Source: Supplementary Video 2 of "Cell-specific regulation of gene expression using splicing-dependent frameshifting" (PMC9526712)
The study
The authors build gene-delivery vectors in which inclusion or skipping of an alternative exon shifts the reading frame, so one construct can encode two different proteins. They test the vectors in cultured cells and in animals.

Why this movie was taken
It tests SLED.CaRPv1, a plasmid encoding two calcium sensors, green jGCaMP7b (exon included; intended for excitatory neurons) and red jRGECO1a (exon skipped; intended for inhibitory neurons). Primary rat hippocampal neurons were transfected and imaged live two days later by confocal microscopy with a 20x objective, after adding bicuculline, a GABA-A receptor blocker. Transfection is sparse, so few cells are in view. Single panel. Colours are computed, not raw fluorescence: the normalised green-minus-red difference at each pixel is multiplied by the sum of both signals and shown with a custom colour table. The text does not say which colour stands for which sensor. 4 frames per second, 240 frames, about 60 s; played at 30 frames per second. No scale bar or clock visible.

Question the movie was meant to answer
What signal does the reporter give in each neuron, and how does it behave over time?

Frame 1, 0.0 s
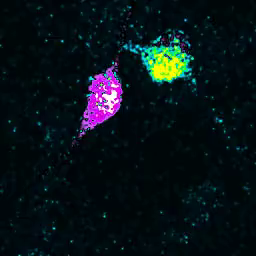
Two transfected hippocampal neurons, lying among many unlabelled ones, have each made a different choice in splicing the same transcript. Including the alternative exon puts jGCaMP7b in frame and skipping it puts jRGECO1a in frame, so the sensor reports the cell's splicing factors and its brightness reports cytosolic calcium. The tapered, spindle-shaped neuron falls on one side of the sensor scale and its rounder neighbour on the other; probably the spindle cell is jRGECO1a-dominant and the rounder one jGCaMP7b-dominant, though the colour key is not given. Shape alone cannot say which is inhibitory.

In such cultures, spikes open voltage-gated calcium channels, and pumps and exchangers then clear the calcium over a second or so. Bicuculline removes GABA-A inhibition, so recurrent excitation typically drives bursts shared across the network. The movie can therefore test whether both sensors report activity and whether each cell keeps its identity.

Now both somata give strong signal, with only faint traces in the processes leaving them, as expected where little cytoplasm lies in focus. Scattered opposite-sign pixels, especially at the rounder cell's upper edge, could be noise or minor co-expression. One frame cannot separate resting sensor fluorescence from a calcium rise already under way.

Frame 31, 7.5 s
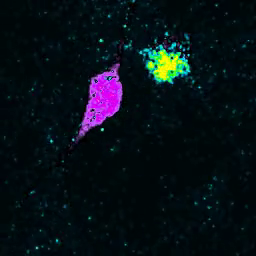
Both neurons are probably settling from a higher calcium level, with no new burst in the interval. In the spindle-shaped cell, the strongest signal at the centre of the soma shrinks mainly over the first two to three seconds and is gone by 7.5 s, leaving a more even, still strong signal. The rounder cell fades at least as clearly and for longer: its bright core loses about half its extent, and its margin and proximal process weaken. Pumps, exchangers and mitochondria could be clearing calcium left by a burst before recording began. The fall is slow for recovery from a brief spike train, however, so bleaching of the sensors is a serious alternative. A later rebound would show that the sensors still respond, though it would not exclude bleaching.

Each soma keeps its side of the sensor scale, as expected for splicing-set identity. Opposite-sign pixels flicker within the spindle cell but stay mostly in the half of its soma away from its neighbour, so noise there may sit on a region where the dominant sensor's lead is small. They also recur at the rounder cell's upper edge, favouring weak co-expression or an overlapping process there.

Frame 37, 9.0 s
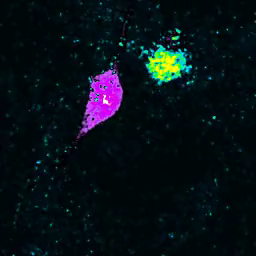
Neither neuron fires a detectable burst in this second and a half; both probably sit in a quiet stretch, with calcium near a steady level. A bicuculline-driven burst would typically lift the whole soma within a frame or two and decay over about a second. Instead, the spindle-shaped cell's strongest signal returns only as a small central patch at 8.0 s, nearly disappears, and returns at 9.0 s. That corrects my earlier "gone by 7.5 s": the thick centre of the soma hovers near the top of the scale, so this is flicker, not the rebound I was looking for. The earlier fall has at least slowed, but a plateau does not separate finished calcium clearance from slowing bleaching.

The rounder cell's core changes texture without a clear rise. Opposite-sign pixels briefly gather along one flank of the spindle cell around 8.5–8.8 s, then thin out, more like noise than a switch in sensor; each soma keeps its splicing identity.

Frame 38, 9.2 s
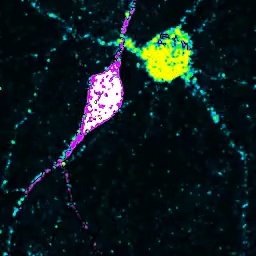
Both neurons have now fired what is almost certainly a shared burst: within one 0.25 s frame, calcium signal jumps across both somata and far out into their processes. With GABA-A inhibition blocked, recurrent excitation has probably driven them together, though one frame cannot show which fired first. Spikes spreading back into the dendrites, plus synaptic input, probably open voltage-gated channels and NMDA receptors there. The spindle cell reaches the top of the scale across most of its soma, so its peak size cannot be read, and its branched lower process appears. The rounder cell fills out and reveals several beaded processes, one crossing its neighbour's upper process.

Both sensors therefore still respond, making an earlier burst's decay more plausible for the initial fall without excluding bleaching. Each soma keeps its splicing identity. Opposite-sign pixels at the rounder cell's upper edge now lie inside its soma, favouring some co-expression, though an overlapping process remains possible.

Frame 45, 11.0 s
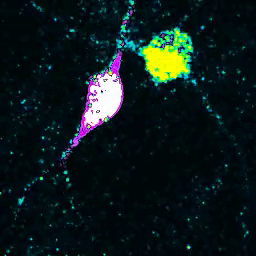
The burst built for one more frame, held for about a second, and is now being cleared, fastest in the processes. Both somata fill further by 9.5 s, so 9.2 s caught the rise rather than the peak. The processes stay lit to about 10.2 s, probably because repeated spikes and synaptic drive keep calcium entering, though slow sensor kinetics could prolong the signal. By 10.5 s they are thinning, and by 11.0 s the distal branches are nearly lost.

Thin processes have more membrane, and so more pumps and exchangers, per volume, which probably speeds clearance; being dim, they would also sink into noise sooner. The rounder soma has already lost about a quarter of its strongest area, mostly in its upper part. The spindle soma retreats less and still sits largely at the top of the scale, which hides much of any early fall.

As the spindle cell's processes dim, opposite-sign pixels replace its own, more likely background or a neighbouring process than resplicing. Those in the rounder soma's upper part keep to that region throughout, arguing against random noise there.

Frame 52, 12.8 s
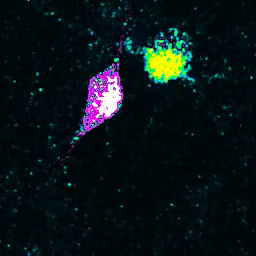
Both neurons are still clearing calcium from the shared burst, and the fall is now plain in both somata, with no new burst interrupting it. The spindle cell drops off the top of the scale first along the flank away from its neighbour and at its lower end, leaving by 12.8 s a patch on the facing side. That patch may be where the soma is thickest in focus, or a nuclear region where calcium clears late; the scale cannot separate these. The rounder cell dims mainly in its upper part, while its lower core shrinks more slowly. Distal processes have sunk into background and only faint proximal stubs remain.

The somata have been clearing for more than two seconds since the processes began to dim and are not finished, longer than the one second or so I first gave, probably through a large calcium load plus slow sensor unbinding. That makes burst recovery a better explanation for the movie's initial fall, without excluding bleaching.

Opposite-sign pixels multiply along the spindle cell's fading flank, as expected when the dominant sensor's lead narrows; each soma keeps its splicing identity.

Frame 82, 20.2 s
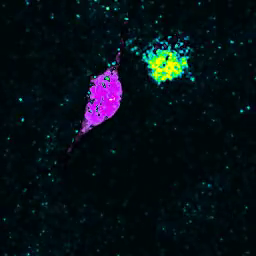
Both neurons finish most of their recovery from the shared burst and settle into a quiet interval. In the spindle cell, the patch at the top of the scale shrinks through 14.0 s, breaks into fragments by 15.2 s and is down to flickering specks from 16.5 s, leaving an even, strong soma signal. The rounder cell's core also contracts mainly before 16.5 s, then keeps declining slowly while its upper part stays weak. Fast then slow is what pumps and exchangers would produce as calcium nears rest, with late mitochondrial release or sensor unbinding probably stretching the tail.

The spindle cell is back near its pre-burst appearance, repeating the opening fall after a burst we actually saw. This favours burst recovery at the start, with bleaching probably a smaller contributor.

Its opposite-sign pixels are commonest in mid-recovery, in the half away from the neighbour, and thin out as rest returns. A narrowed lead of the dominant sensor remains possible if a second signal on that side, from weak co-expression or an overlapping process, decays more slowly; single pixels still flicker like noise. Both splicing identities persist.

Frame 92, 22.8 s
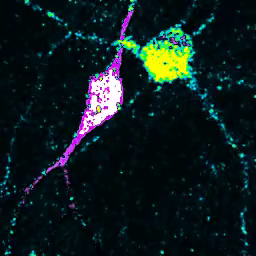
Both neurons have fired a second shared burst, about 13.5 s after the first. They stay at their quiet baseline through 22.5 s with no visible ramp; one frame later calcium signal fills both somata and runs far along their processes. Such all-or-none recurrence suits a disinhibited network that must recover between bursts. In bicuculline-treated cortical cultures, modelling assigns the stopping of each burst mainly to synaptic depression and the long silences to slow adaptation such as potassium currents [PMC3795681]; similar fatigue is probable here. The order of firing is unresolved.

The spindle soma again reaches the top of the scale, so bleaching has not abolished its response, though burst sizes cannot be compared. A central area stays below maximum, perhaps the nucleus, where calcium arrives later or sensor is scarcer.

Opposite-sign beads now continue along the spindle cell's distal branches. Because they light up with the burst, background alone, my 11.0 s reading, no longer suffices. A thin beaded neurite from the underside of the rounder soma lights in the same frame and runs past the spindle soma toward its lower branch point, so the rounder cell's own processes probably supply some of these beads; weak co-expression remains possible. Each soma still keeps its splicing identity.

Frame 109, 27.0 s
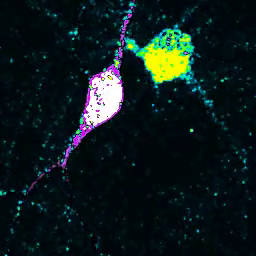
Both neurons probably keep firing, or receiving synaptic drive, through most of this interval, making the second burst much longer than the first. Their distal processes stay lit through 26.2 s, about 3.5 s after onset, whereas after the first burst they were thinning within about 1.3 s. If thin processes clear calcium at a similar rate each time, entry must have continued. Recurrent excitation through slow NMDA receptors could sustain this, perhaps as several volleys that saturation and sensor kinetics merge.

By 27.0 s calcium is falling in the processes of both cells: the rounder cell's crossing process is nearly lost and the spindle cell's branches are thin. Both somata lag, as in the first recovery.

The spindle soma's central area reached maximum by 23.5 s, favouring late calcium arrival over scarce sensor, though a burst still building would look the same. The distal opposite-sign beads fade with the burst, again fitting calcium signal from weak co-expression or neighbouring processes. Each soma keeps its splicing identity.

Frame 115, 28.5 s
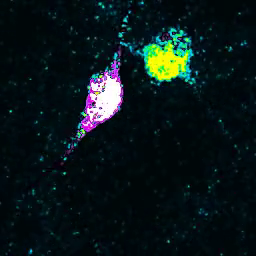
Both neurons are clearing calcium without visible new drive, so the long second burst has probably ended. Their thin processes empty first: the rounder cell's crossing process and the spindle cell's distal branches fade into background by about 27.8 s, and by 28.5 s mostly proximal stubs remain.

The somata follow more slowly. The spindle soma comes off the top of the scale along the flank away from its neighbour and at its lower end, while the side facing its neighbour stays at maximum. The rounder cell weakens in its upper part as its lower core shrinks modestly. The first recovery took the same course, so this pattern probably reflects fixed cell structure, such as thickness in focus or nuclear position, rather than where each burst began.

Opposite-sign beads remain along the spindle cell's upper process as its own signal fails there. Slower decay of a weakly co-expressed sensor, an adjacent process or noise could each explain them. Each soma keeps its splicing identity.

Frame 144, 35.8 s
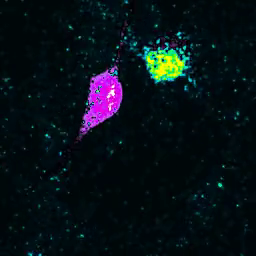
Both neurons recover from the second burst without firing a third, and their clearance slows as calcium nears rest. The spindle soma's patch at maximum shrinks fastest before about 32 s, fragments by 33.2 s and leaves only flickering specks from 34.5 s. The rounder cell loses signal mainly in its upper part, then its lower core contracts and turns patchy.

The spindle soma first reaches specks about 12 s after onset, against about 7 s after the first burst. Longer firing explains most of that delay; the rest probably reflects a larger load, with mitochondria releasing calcium they had taken up.

Opposite-sign beads on the spindle cell's upper process give way to its own faint sign from 29.8 s, so they were a transient of late recovery, fitting a slower-decaying second sensor or an adjacent process. Those in the rounder soma's upper part persist as its own signal fades, favouring overlap or co-expression there. Both splicing identities hold.

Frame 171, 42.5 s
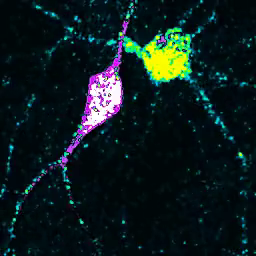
Both neurons have fired a third shared burst, after a quiet interval in which the last calcium drained slowly. Through 41.5 s neither soma ramps up. The spindle cell fades slightly further, with only specks near maximum, and the rounder cell's core stays patchy. By 42.5 s calcium signal fills both somata and their processes again; the sampling hides which cell led.

This burst comes about 20 s after the second began, against 13.5 s between the first two. A longer burst followed by a longer pause is what deeper vesicle depletion and stronger calcium-activated potassium currents would produce, although two intervals cannot establish a rule. Both sensors still respond strongly, so bleaching remains minor at most.

Opposite-sign beads return along the spindle cell's distal branches with the burst. Similar beaded processes also light up away from both somata, so neighbouring axons or dendrites running alongside are plausible, but weak co-expression remains possible. Each soma keeps its splicing identity.

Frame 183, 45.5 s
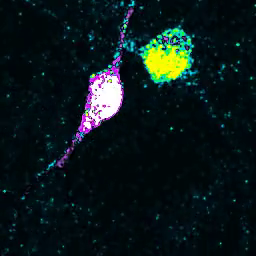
Both neurons sustain the third burst for about 2.5–3 s before the drive stops and clearance begins. Their processes stay lit through 45.0 s, then lose most of their signal by 45.5 s, including the rounder cell's thick crossing process. A fall that fast means neither pumping nor sensor unbinding is very slow there, so the preceding plateau probably needed continuing calcium entry from repeated spikes and synaptic drive.

The burst was clearly shorter than the second, about 3 s against 4.5 s to half-fall in the processes, although the rest before it was longer, about 15 s against 12 s. A longer pause therefore did not buy a longer burst. Vesicle refilling alone probably does not set duration; potassium currents or chance could matter too.

The spindle soma becomes more uniformly maximal after 42.5 s, again fitting a burst still building or late nuclear calcium, but slightly less of it reaches maximum than in the first two bursts. Its flank away from the neighbour and lower end weaken first, as before. Along its distal branches, opposite-sign beads partly yield to its own sign by 44.0 s, which could reflect different sensor kinetics, but noise or neighbouring processes remain possible. Both splicing identities hold.

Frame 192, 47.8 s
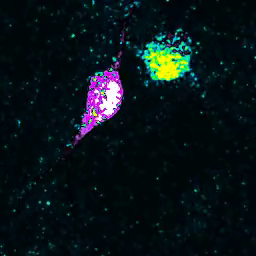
Both neurons clear calcium from the third burst without firing again. The spindle cell's branched lower process is nearly lost by 46.5–47.0 s and its upper process thins to a faint trace, while its soma follows more slowly. The soma leaves the top of the scale from the flank away from its neighbour inward, so by 47.8 s a shrinking patch remains on the facing side, in the same place as after both earlier bursts. That third repeat strengthens the case for fixed structure, such as soma thickness or nuclear position, over differences in where each burst began.

The spindle cell reaches this stage about 5 s after onset, between the 4 s of the short first burst and the 8 s of the long second. Recovery time thus follows how long calcium entered, with little sign that clearance is failing.

The rounder cell's core turns patchy and its upper part weakens, where opposite-sign pixels persist. Those in the spindle soma multiply again, on the flank away from its neighbour as in both earlier recoveries. Single pixels shift like noise, but the fixed side suggests a region where the dominant sensor leads by less: a thinner soma, an overlapping process or weak co-expression. Both splicing identities hold.

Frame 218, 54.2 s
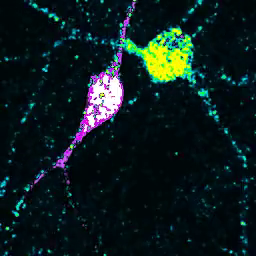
Both neurons finish clearing the third burst and then fire a fourth together. The spindle soma's patch at maximum shrinks, fragments by 51.0 s and leaves specks by 52.0 s, while the rounder cell's core turns patchy. Neither cell ramps up through 53.8 s. At 54.0 s the burst is caught starting: the spindle cell's lower branches and the rounder cell's long lower process light together, while both cells' upper processes are still dark and the somata barely change; by 54.2 s everything is filled. Dendrites leading the somata should not spare the upper ones, so firing probably began partway through the scan of that frame. The order remains unresolved, but both cells started within about a quarter second.

This burst comes about 11.5 s after the third began, against 20 s after the longer second. That fits longer bursts bringing longer pauses, but the brief first burst was followed by 13.5 s, so duration alone does not set the pause. Vesicle refilling and potassium currents may set when the network can fire again, with chance synaptic activity probably setting when it does; cultured cortical networks under bicuculline show such a refractory period followed by random triggering [PMC3795681].

In the rounder soma, strong signal now surrounds the upper patch of weak and opposite-sign pixels. A sensor-poor nucleus, where neither sensor clearly leads, thus becomes an alternative to overlap or co-expression. Sensors still respond strongly, and both splicing identities hold.

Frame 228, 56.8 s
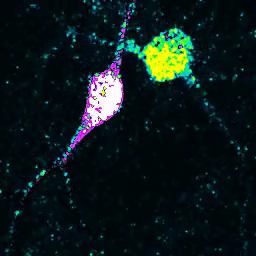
Both neurons sustain the fourth burst until about 56.2 s, then begin clearing calcium together. Their processes stay lit for at least 2 s after the burst appears, then fade within half a second: by 56.8 s the rounder cell's long lower process is broken into faint beads and the spindle cell's branches are thin. Such a shared stop suggests that recurrent drive failed across the network, probably through vesicle depletion and potassium currents, rather than each cell ending its own spiking.

This burst lasts roughly as long as the third despite a shorter preceding pause, again arguing that rest alone does not set duration. The spindle soma fills to maximum after 54.2 s and still lags its processes, with only its lower end retreating.

In the rounder soma, the weak upper patch stays put throughout the burst while its opposite-sign pixels shift, fitting a sensor-poor nucleus with noisy balance, though overlap remains possible. Opposite-sign beads outlast the spindle cell's own distal signal, compatible with adjacent processes or a slower-decaying second sensor. Both splicing identities hold.

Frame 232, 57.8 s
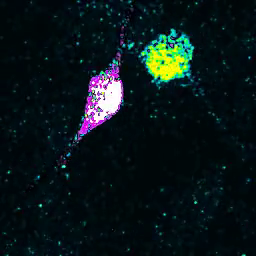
Both neurons are clearing calcium from the fourth burst with no sign of renewed drive, and again the thin processes empty ahead of the somata. The spindle cell's distal branches and the rounder cell's long lower process are nearly lost by 57.2 s, and the crossing process is down to a stub by 57.8 s. The spindle soma comes off maximum at its upper and lower ends and along the flank away from its neighbour, leaving the facing side saturated. This is the fourth burst to end that way, so fixed cell structure remains the best explanation.

The rounder soma's upper part weakens first while its lower core shrinks modestly. A nucleus that clears calcium late should instead outlast its surroundings, so this region is probably thinner in focus or poorer in sensor.

The spindle cell's upper process keeps a faint trace of its own sign as most opposite-sign beads there vanish. That weakens the slower-decaying second sensor I suggested at 56.8 s; adjacent processes or noise fit better. Both splicing identities hold.

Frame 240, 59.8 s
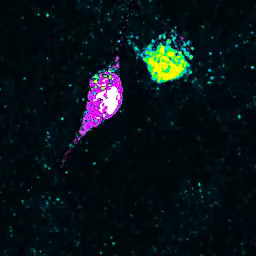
Both neurons are still clearing calcium from the fourth burst when the recording ends, with no fifth burst under way. The spindle soma's patch at maximum loses its edges and breaks up on the flank away from its neighbour, leaving an irregular remnant on the facing side about 6 s after onset. That resembles the third recovery, so pumps, exchangers and sensor unbinding show no obvious slowing after repeated loads. The rounder cell's upper part thins into scattered signal while its lower core holds, again fitting a shallower or sensor-poor region.

Opposite-sign pixels along the spindle cell's lower neck yield to its own sign by 59.0 s, while others multiply in the half of the soma away from its neighbour, as in each earlier recovery. Individual pixels flicker, but the repeated side and timing argue against pure noise; a thinner soma, an overlapping process of the rounder cell or weak co-expression could each narrow the dominant sensor's lead there.

Across four bursts each neuron kept its splicing identity while calcium rose and fell in both. Shared bursting cannot tell which is inhibitory, and their recoveries cannot be compared directly because different sensors and a saturating scale report them.

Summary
Each transfected neuron splices the same reporter transcript in its own way. Including the alternative exon yields jGCaMP7b and skipping it yields jRGECO1a, so the dominant sensor reports splicing and its brightness reports calcium. The spindle-shaped and rounder neurons held opposite identities throughout.

Both began by losing signal, probably recovering from a burst before recording. Four shared bursts followed, first seen at 9.2, 22.8, 42.5 and 54.0 s. Each filled both somata and their processes within a frame or two, with no visible ramp beforehand. With GABA-A receptors blocked, recurrent excitation probably ignited the network, while vesicle depletion and potassium currents probably ended each burst. Measured to half-fall in the processes, the bursts lasted about 1.8, 4.5, 3 and 2.8 s. Processes then emptied within about a second, and somata took several seconds more, longest after the longest burst, as pumps, exchangers and sensor unbinding would produce. Quiet soma levels returned to about the same value before each burst, but about 15–20% less of each soma reached the top of the scale in the last burst than in the first; a smaller calcium load or some sensor bleaching could explain that. The movie ended during the fourth recovery (59.8 s).

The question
The movie answers this partly. Each neuron gives a signal dominated by one sensor, and its sign stays the same at rest (0.0 s), during bursts (9.2, 22.8, 42.5 and 54.2 s) and in recovery (11.0, 28.5, 47.8 and 59.8 s). Its strength rises and falls with shared bursts, so both sensors still respond at the end. The spindle cell is probably jRGECO1a-dominant and the rounder one jGCaMP7b-dominant, but without a colour key this is inference. Nothing here independently identifies either cell as excitatory or inhibitory. The combined display and its saturation also prevent measuring leak expression, peak size or relative kinetics, and only two cells are sampled.

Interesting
1. Burst intervals varied (about 13.5, 20 and 11.5 s). The longest burst was followed by the longest pause, but the shortest was not followed by the shortest, and the longest rest did not give the longest burst. Fatigue may set when bursting is permitted, with chance excitation triggering it, as inferred for cortical cultures in bicuculline [PMC3795681]. Confidence is low with three intervals. Longer recordings, with potassium-channel blockers or altered vesicle refilling, would test this.

2. The spindle soma's strongest signal repeatedly retreated to the side facing its neighbour, and opposite-sign pixels multiplied on the other side in every recovery. The locations are reliable; their cause is not. The far side could be thinner or poorer in sensor, or a second signal there, from weak co-expression or an overlapping process, could subtract from the displayed difference. A nuclear marker, a calcium-insensitive volume marker, separate channels and confocal stacks would separate these.

3. Opposite-sign beads lit up along the spindle cell's distal branches during bursts. They could be weak co-expression, which would mean incomplete splicing selectivity, or active neighbouring processes. I moderately favour neighbours, because a thin neurite from the rounder soma runs past the spindle soma to its lower branch point and lights with each burst. Background specks share that sign, so an offset between channels could contribute. Raw separate channels, bead tracing at higher resolution and single-cell transcript measurements would decide.

